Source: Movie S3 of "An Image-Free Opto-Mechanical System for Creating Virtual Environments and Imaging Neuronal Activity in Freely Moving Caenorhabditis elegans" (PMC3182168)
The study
The authors build a motorized stage that keeps a fluorescent neuron centred under a 63× objective while the worm crawls freely, and record neurons of the locomotion circuit.

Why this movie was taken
It pairs activity of the command neuron AVA with behaviour in one young adult, between coverslip and agarose. The calcium sensor TN-XL is expressed from the nmr-1 promoter (wild-type background), in AVA and some other neurons. Upper left: 4× infrared spotting camera; the bright ring is reflectance from the 63× objective. Upper right: track of the target, black dot = current position, scale bar 300 µm. Lower left: 63× calcium camera, sensor fluorescence. Lower right: AVA yellow/cyan emission ratio (higher = more calcium; bar 20% ΔR/R) above velocity (µm/s); a vertical cursor marks current time, about 0 to 59 s. Traces are drawn in full throughout. Blue = forward, red = reverse.

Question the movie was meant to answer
How, if at all, does AVA calcium relate to the direction of locomotion in a freely moving worm?

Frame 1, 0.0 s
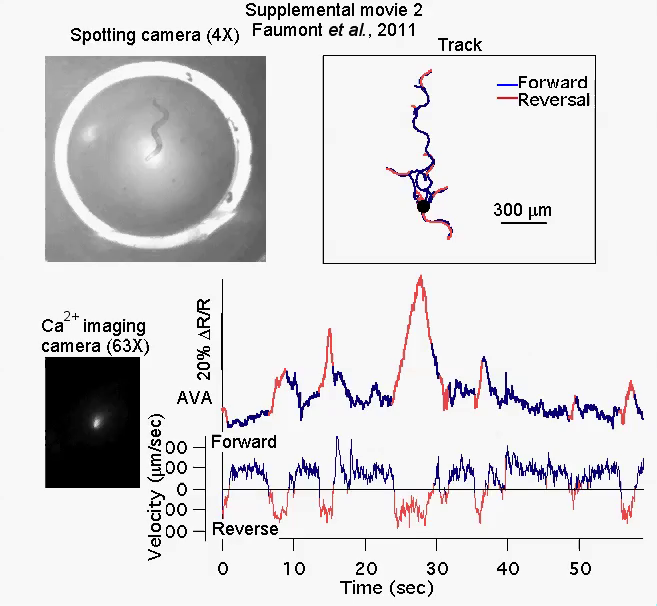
The system is the switch that sets a worm's direction of travel. AVA is a pair of command interneurons with cell bodies in the head and axons running down the ventral nerve cord. Earlier ablation and wiring studies show that AVA drives the A-type motor neurons for backward crawling, while AVB and PVC favour B-type motor neurons and forward crawling. Either set propagates bending waves along the body wall muscles, in opposite directions. TN-XL, a troponin-C-based FRET sensor, changes its yellow/cyan ratio when it binds calcium, so AVA activity can be followed while the worm chooses its own movements. The ratio, not the brightness of the soma, is the readout, which helps cancel changes from motion and focus.

The worm now appears to be finishing a reversal. Its velocity is negative at time zero and crosses to forward within about a second on the pre-drawn trace, while AVA calcium starts modestly raised and drops to near its lowest level. The body holds a sinusoidal crawling posture, with the end under the objective presumably the head, since the tracked AVA soma glows there. The recording starts mid-reversal, so how AVA calcium rose at its onset is unseen. Correlation alone will also not show whether AVA causes the reversals.

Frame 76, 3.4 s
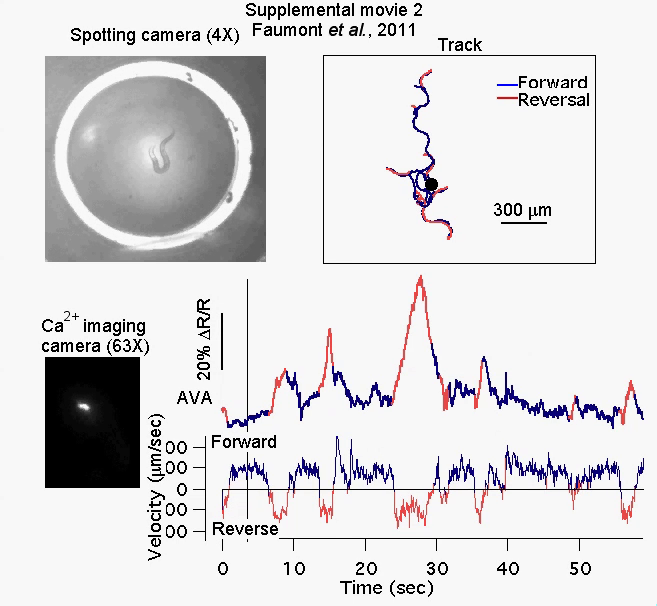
The direction switch has flipped to forward, and the worm is using the change to reorient. Velocity crosses zero at about 1 s and then holds at roughly 100 µm/s forward, while the AVA ratio falls to its trough and stays low, with only a slight upward creep. Quiet AVA probably withdraws drive from the A-type motor neurons, letting the AVB/B-type pathway propagate waves from head to tail.

The head leads into a deep bend, and the body follows it around until the worm forms a hook with its head pointing back alongside its trunk. The tracked neuron advances about 150 µm, and its soma rotates with the head. This resembles the reversal-then-turn sequence that other studies describe, in which head and neck motor neurons such as SMD and RIV shape the bend; none of these is resolved here. Low AVA calcium therefore accompanies both forward movement and sharp steering, suggesting that AVA activity tracks backward movement rather than bending itself.

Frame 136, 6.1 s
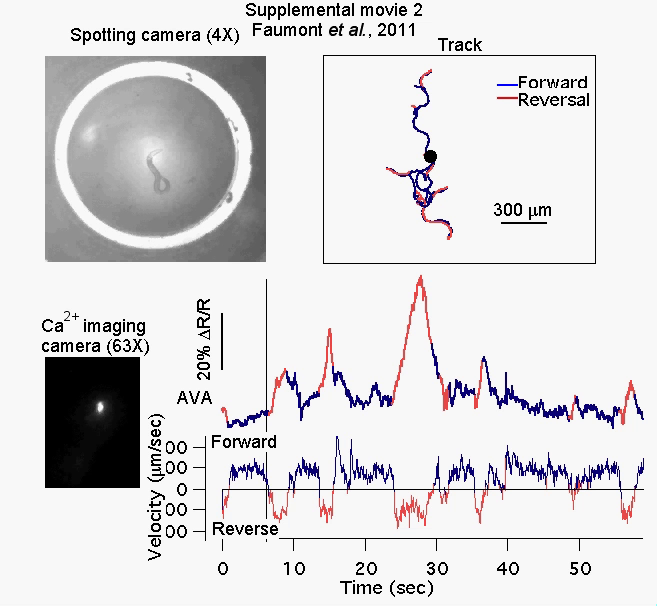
The forward circuit is still in control, and the worm is completing its reorientation by drawing the rest of its body through the turn. The deep bend that began near the head now lies in the posterior, where the tail curls toward the trunk and comes to touch it while the head leads away along a new path. A bend passing rearward along the body is what head-to-tail wave propagation produces. The B-type motor neurons probably carry it; other work finds that they are strongly activated by proprioception, so a bend in one region can help recruit the next [PMC5780044]. The tracked neuron advances roughly 200 µm at a fairly steady forward velocity, which starts to fall only near the end.

AVA calcium stays low through most of the turn, supporting the idea that strong AVA activation is not needed for bending. Its ratio nevertheless creeps up by a few percent before velocity becomes negative. This could be AVA slowly depolarizing toward its next reversal, but sensor drift could look the same. The steep rise on the pre-drawn trace still lies ahead.

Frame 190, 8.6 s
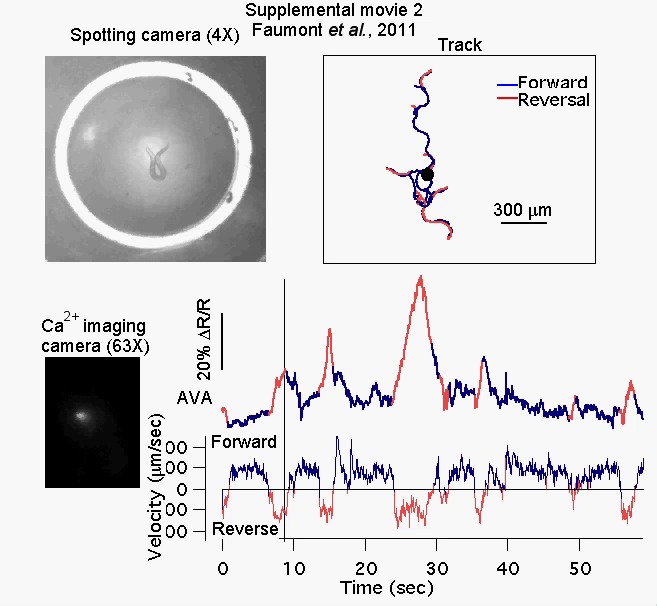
The direction switch has flipped to reverse, and AVA is now strongly active. Velocity crosses zero at about 6.5 s and reaches roughly 140 µm/s backward, while the AVA ratio climbs by about 15%, steeply at first and then more slowly toward a local peak. The calcium rise begins close to the velocity change. Somatic calcium and sensor kinetics lag voltage, so this timing cannot show which came first.

AVA is probably depolarizing the A-type motor neurons, which then propagate waves from tail to head. The worm's posture fits: the tail, curled at the start, now extends away, and the deep bend sits farther forward along the trunk. After a brief hesitation, the neuron backs along much of the path it had just advanced along. The same bend therefore accompanied low AVA calcium going forward and accompanies high calcium going backward, strengthening the link to direction. The soma dims as the ratio rises, probably through focus or motion rather than reduced activity.

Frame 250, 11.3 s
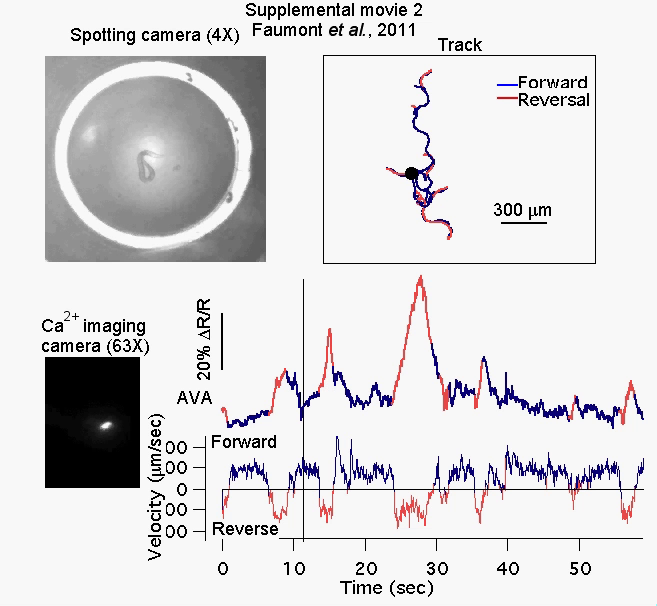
The direction switch is returning to forward, but in steps. Backward speed was already falling as AVA calcium peaked near 8.8 s. Velocity crosses zero at about 9.2 s, rises briefly forward, stalls near 10 s, then holds at roughly 100 µm/s. AVA calcium declines only partly during the hesitation, then drops steeply as forward movement becomes sustained, erasing most of the reversal rise by 11 s.

The reversal leaves the body folded in a closed loop, with the head lying against the tail region. During the stall the head stays pressed there; it then swings across the tail while the tail is drawn in beneath it, and by 11.3 s it points along a new course with the loop behind it. Self-contact may therefore have held the head back, although the backward and forward circuits competing before the B-type pathway wins would also give a stall.

Calcium clearance may explain why the ratio falls after velocity turns, since AVA voltage could drop first. The sharpest dip comes as the soma blurs and shifts across the field, so its depth may be partly a motion effect; the ratio then rebounds a little. The worm is again turning sharply after a reversal, while AVA calcium is falling.

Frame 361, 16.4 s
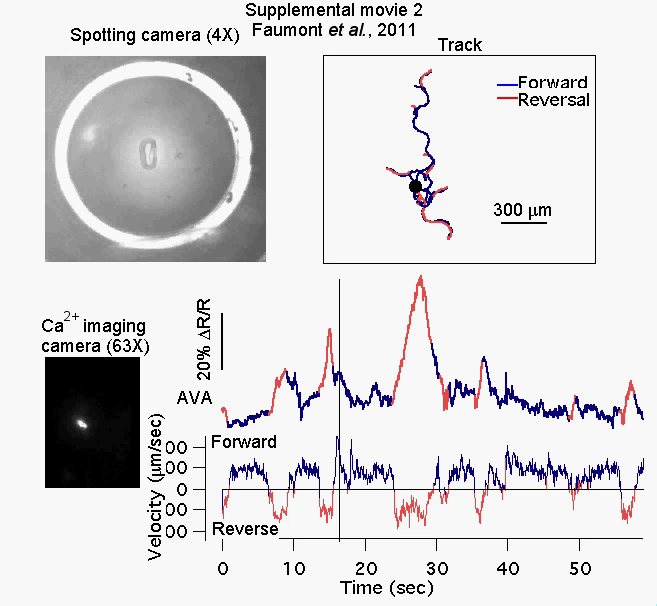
The direction switch has gone through another full cycle, ending in an omega-like turn. The worm first advances about 170 µm, with AVA calcium creeping up by roughly 5%. Velocity turns negative near 13.6 s, and the neuron then backs along nearly the same path while its ratio climbs about 22%, most steeply after backward movement is established.

This calcium peak exceeds the previous one although the reversal is briefer and no faster, so AVA calcium does not simply encode backward speed or duration; the soma dims near the peak, so some of the height may be a motion effect. The ratio peaks near 15.0 s and falls by more than half before velocity crosses to forward near 15.5 s, as if AVA drive were already ending during the reversal.

The body then closes into a ring as the head curls inside the tail and swings onto a new path. That swing probably inflates the brief forward burst above 200 µm/s, since velocity follows the soma. AVA calcium remains above its pre-reversal level with a small shoulder, perhaps slow clearance or residual activity.

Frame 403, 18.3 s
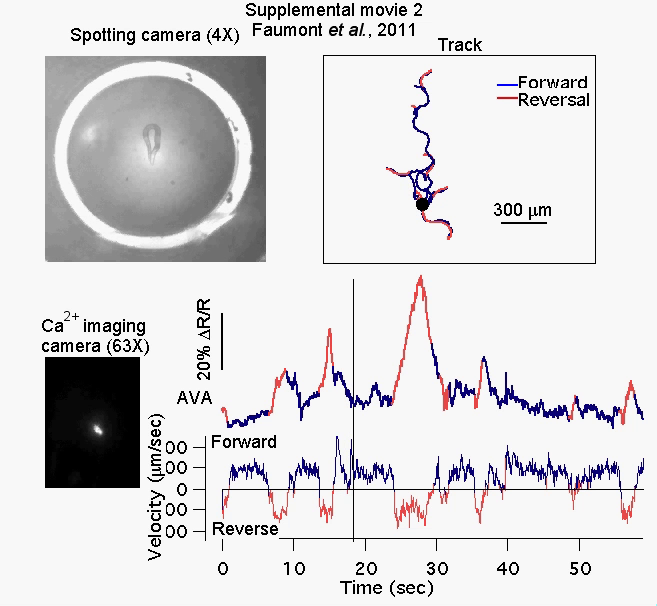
The forward state is consolidating as AVA calcium finishes decaying from the reversal. The ratio falls by about 10% to roughly its pre-reversal level, so the earlier shoulder was transient. Its decline over about two seconds fits calcium clearance and sensor unbinding, though brief residual AVA activity remains possible.

The worm is working its way out of the omega-like turn: its closed ring becomes a teardrop, with the head pushing out past the tail region. The neuron advances about 125 µm, but in two steps. Velocity drops nearly to zero around 17.5 s, spikes near 18 s, then settles toward 100 µm/s. The head probably meets its own body and then slips past it, although a brief pause in circuit drive would look similar. The soma blurs and dims during this pause, then sharpens as the head emerges.

AVA calcium keeps falling through the stall, suggesting that slowing alone does not require AVA activation, and that this was an interruption of forward movement rather than a failed reversal.

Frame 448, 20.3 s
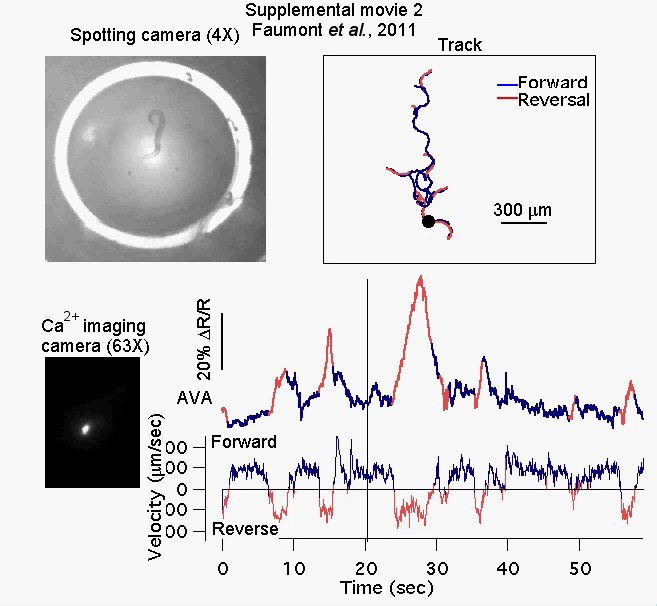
The worm has settled into forward crawling and is drawing its posterior out of the omega-like turn. The teardrop opens into a question-mark shape: the deep bend now lies near the tail, the mid-body straightens, and the head starts a new, shallower bend. Ordinary head-to-tail waves are thus replacing the turn, probably carried by B-type motor neurons under AVB drive, though neither is imaged. The neuron advances a little over 100 µm, without the stall seen earlier.

AVA calcium stays near a local trough, varying by only a few percent, so its decay from the reversal appears complete. The ratio stays flat while the soma rotates with the head and shifts across the field, suggesting that modest motion alone need not create large signals. This trough is still roughly 7% above that of the first forward run, so forward crawling has no single AVA ratio; mild residual AVA activity or baseline drift could explain the difference.

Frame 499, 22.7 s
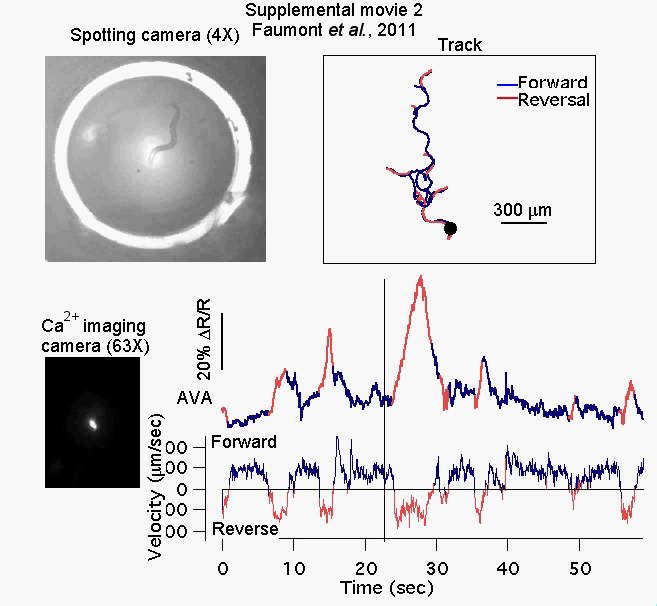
The forward circuit remains in control even though AVA shows a small, transient calcium rise. The ratio climbs about 7%, peaks near 21.4 s and returns close to its trough by about 22.5 s, while velocity stays forward at roughly 60 to 100 µm/s and the neuron advances about 150 µm. AVA may have depolarized briefly without enough drive to engage the A-type motor neurons and overcome the forward pathway. Because the soma rotates with the swinging head during the bump, a motion effect is also possible. Either way, a small ratio increase does not by itself mean a reversal, which weakens any reading of the earlier slow creep as a dependable prelude.

The worm has now nearly cleared the turn: its hooked tail straightens and the body takes on a shallow S, while the head bends onto a new course. This is how head-to-tail propagation restores ordinary crawling, with the old deep bend leaving at the tail as a new one forms at the head.

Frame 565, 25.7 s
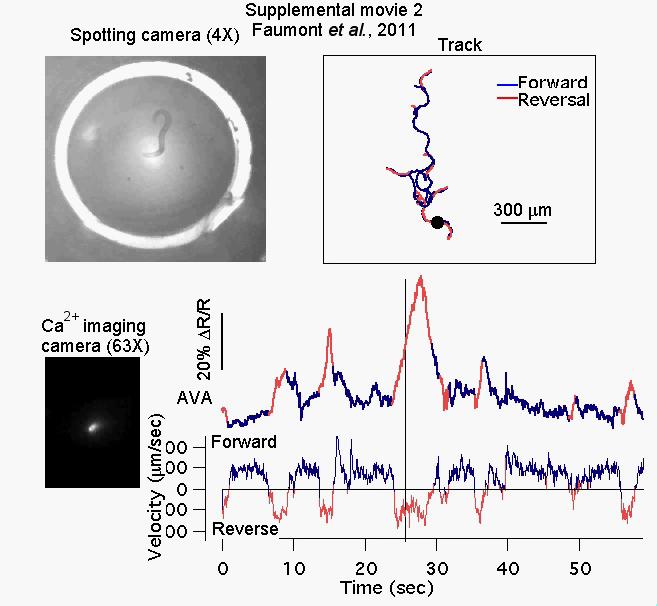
The direction switch has flipped to reverse, and AVA is in the rising phase of its largest calcium response so far. The worm first advances another 60 µm or so with a nearly flat ratio, then velocity crosses zero near 24 s. The ratio turns upward at almost the same moment, too close to say which came first, and climbs about 20% by 25.7 s. With no creep beforehand, a gradual calcium build-up is not needed for a reversal.

Backward speed peaks early, near 180 µm/s, then eases toward 100 µm/s while calcium keeps rising. Sustained AVA depolarization probably lets calcium accumulate. Soma dimming accompanies part of the rise, so its exact size is less certain.

The neuron retraces about 150 µm of its path while the tail, now leading, curls into a new hook. Bending that starts at the tail fits waves driven forward by A-type motor neurons, which are not imaged.

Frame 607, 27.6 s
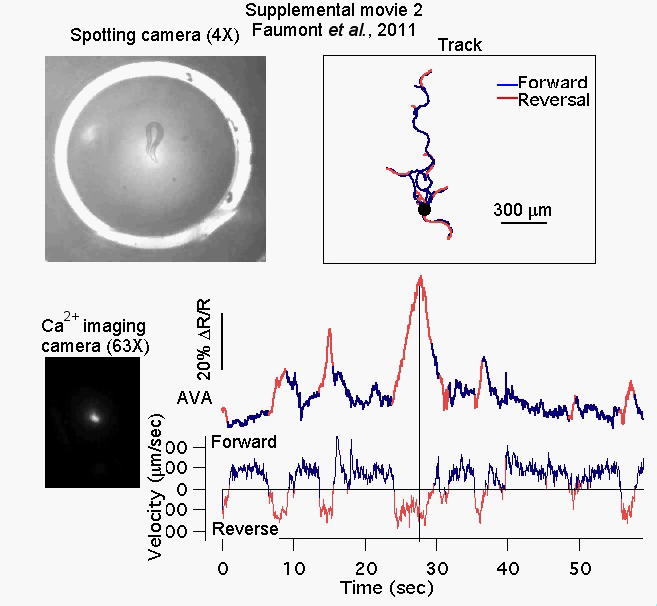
The backward circuit remains engaged, and AVA has now reached the highest calcium level of the recording. The ratio climbs another 24% or so, bringing the rise to about 45% since the reversal began, while the neuron backs up another 120 µm or so. Backward speed fluctuates around 100 µm/s without a matching increase, so here calcium follows how long the reversal lasts more than instantaneous speed. Sustained depolarization probably lets calcium enter faster than it is cleared. Slow sensor binding is a poor explanation for a climb of nearly four seconds, because the ratio fell by more than half within about 0.5 s at the end of the reversal near 15 s. The rise stays smooth as the soma shifts, rotates and partly regains its brightness, making motion a less likely explanation for most of it.

The tail, still leading, extends back alongside the trunk, turning the open hook into a narrow hairpin. More of the body is threaded around the same bend, which therefore moves headward along the worm, as expected for tail-to-head propagation by A-type motor neurons. The slowing of the rise near the peak may mean AVA drive is starting to wane, though the worm is still reversing.

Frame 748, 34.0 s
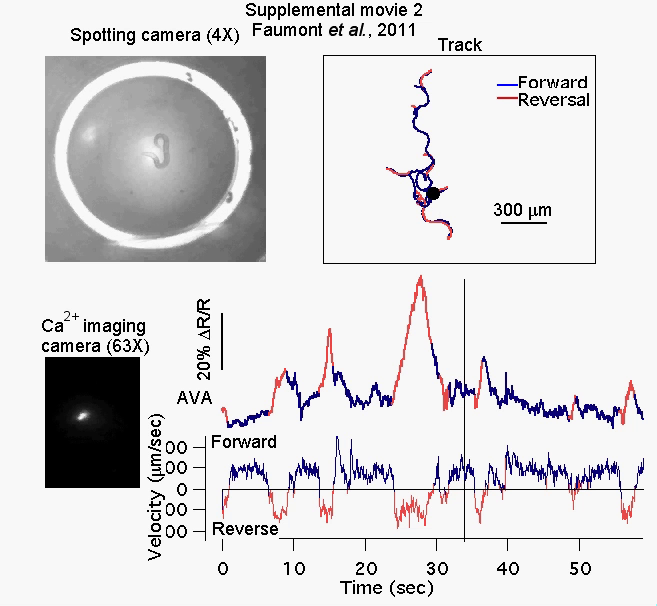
The backward circuit is shutting down, and the worm returns to forward after one interruption. AVA calcium peaks near 27.8 s and loses nearly two-thirds of its rise while the worm is still reversing, even as backward speed briefly surges to about 150 µm/s. AVA drive is therefore probably fading before the direction changes. Velocity first crosses to forward near 29.5 s, turns weakly negative again from about 30.6 to 31.6 s, then holds near 100 µm/s forward.

That second reversal is slight. The neuron ends almost where it started, the body barely changes shape, and the head lies pressed against the tail region throughout. Contact with its own body may simply have pushed the head back, without a new backward command. If it was a true reversal, other backward neurons such as AVE or AVD could have carried it; in ablation work, worms without AVA still start reversals but lose the long ones [PMC5965667]. The ratio keeps falling into a jittery trough with no clean rise, although the off-centre, dimming soma could hide a small response.

The head then curls around the tail tip to its other side and leads off along a new curve for about 150 µm, again turning after a reversal. AVA calcium shows a bump of about 6% near 33 s during this forward movement, as the soma crosses the field and blurs.

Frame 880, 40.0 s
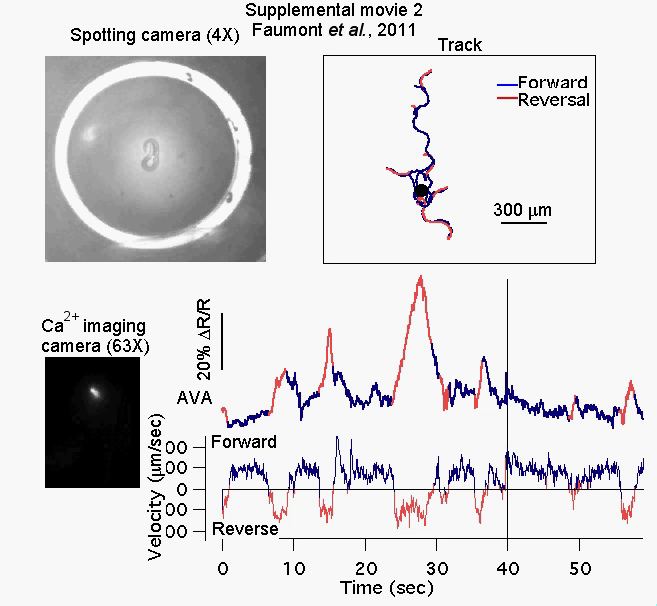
The direction switch completes another cycle, again ending in an omega-like turn. The neuron advances about 90 µm with AVA calcium nearly flat, then velocity turns negative just after 35 s and reaches roughly 150 µm/s backward. The AVA ratio first dips by about 4%, then climbs about 17%, mostly once backward movement is under way, to a peak some 12% above its pre-reversal level as the reversal ends near 36.7 s. This restores the coupling that failed near 31 s, probably through renewed AVA drive to A-type motor neurons.

The ratio then loses most of its rise by 38 s as the hook closes into a tight coil, so deep bending again accompanies falling AVA calcium. The head curls inside the ring until it reaches the opposite side of its own body. Forward movement stalls there near 38.5–39.5 s, dips briefly backward, then jumps to about 200 µm/s as the head flips round inside the tail. The head was therefore probably held against its own body and then slipped free, as suggested at 18.3 s. The very brief ratio spike at this jump is more likely motion than calcium, since it rises and collapses almost instantly.

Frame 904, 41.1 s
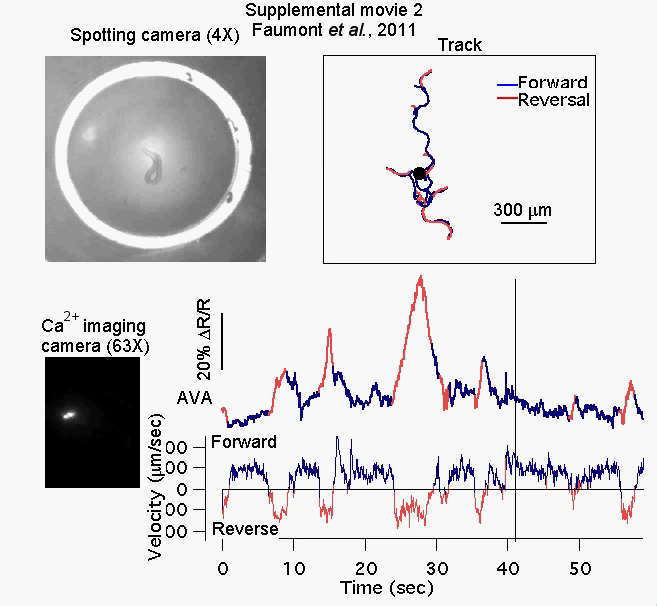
The forward circuit has taken firm hold, and the worm is escaping its coil head first. The head pushes out past the posterior and straightens onto a new course, while the deep bend stays behind as a loop in the rear half of the body. The neuron advances roughly 100 µm in about a second, with velocity staying forward at around 100 to 170 µm/s and no further stall. This fits the idea that the head had been held up against its own body and is now free, with B-type motor neurons probably carrying the bend tailward.

AVA calcium stays low, drifting down by only a few percent, so fast forward movement out of a deep turn needs no AVA activation. One brief uptick of about 4% near 40.6 s comes as the soma swings across the field and dims, then vanishes. Abrupt head movement can thus probably produce small ratio blips, which supports reading the larger spike at the moment of release as motion too.

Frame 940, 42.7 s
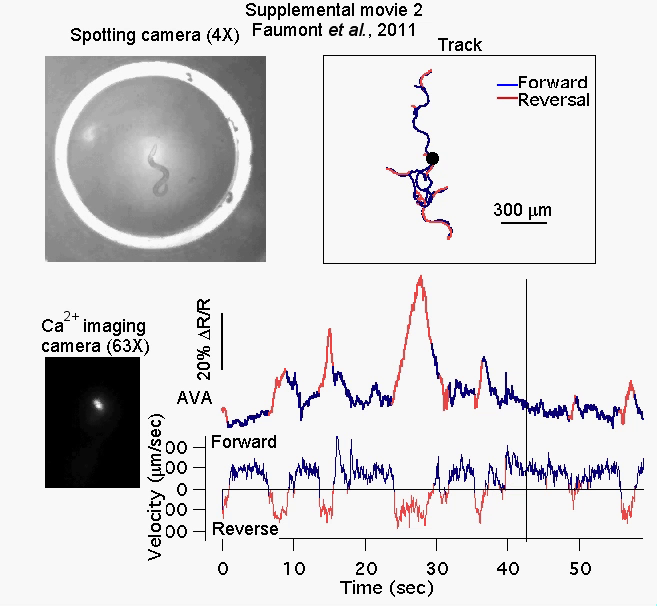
The forward circuit stays engaged, and the worm is turning its escape from the coil into ordinary crawling. The neuron advances about 140 µm along a curve at roughly 100 µm/s with no stall. The closed loop in the rear half of the body opens into an S ending in a tail hook, while the head swings into a new bend and the soma rotates with it. Old curvature leaving toward the tail as new curvature forms at the head fits head-to-tail waves, probably carried by B-type motor neurons under AVB drive.

AVA calcium slips only another 2–3%, with no spike as the soma rotates and crosses the field. The ratio is now slightly below its level just before the reversal at 35 s, so that response has fully decayed. The slow decline probably reflects AVA staying quiet as residual calcium clears, although mild bleaching or sensor drift could look the same.

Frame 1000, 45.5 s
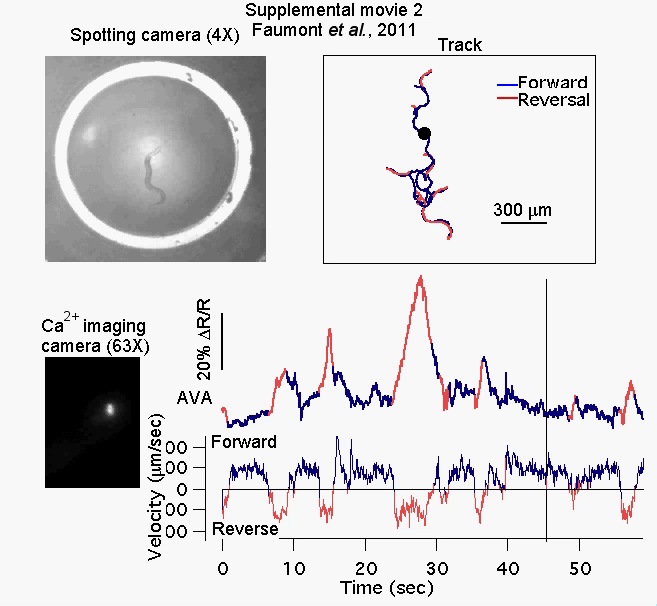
The worm has returned to ordinary forward crawling with AVA quiet. The tail hook left from the omega-like turn opens out, leaving a shallow S-shaped body, while the head swings from one side to the other as the neuron advances roughly 180 µm along a gently wavy path. Small alternating head bends passed rearward fit regular forward waves, probably driven by B-type motor neurons.

The AVA ratio falls by about 3% overall, with a bump of similar size near 44.8 s that does not interrupt forward velocity. As the soma crosses the field with the head swing then, motion could explain it. The velocity trace touches or just crosses zero near 45.5 s, too briefly to count as a reversal.

The ratio now matches the later part of the first forward run. The raised trough at 20.3 s was therefore not permanent upward drift; lingering AVA activity or calcium becomes more plausible, though bleaching could also have lowered the ratio.

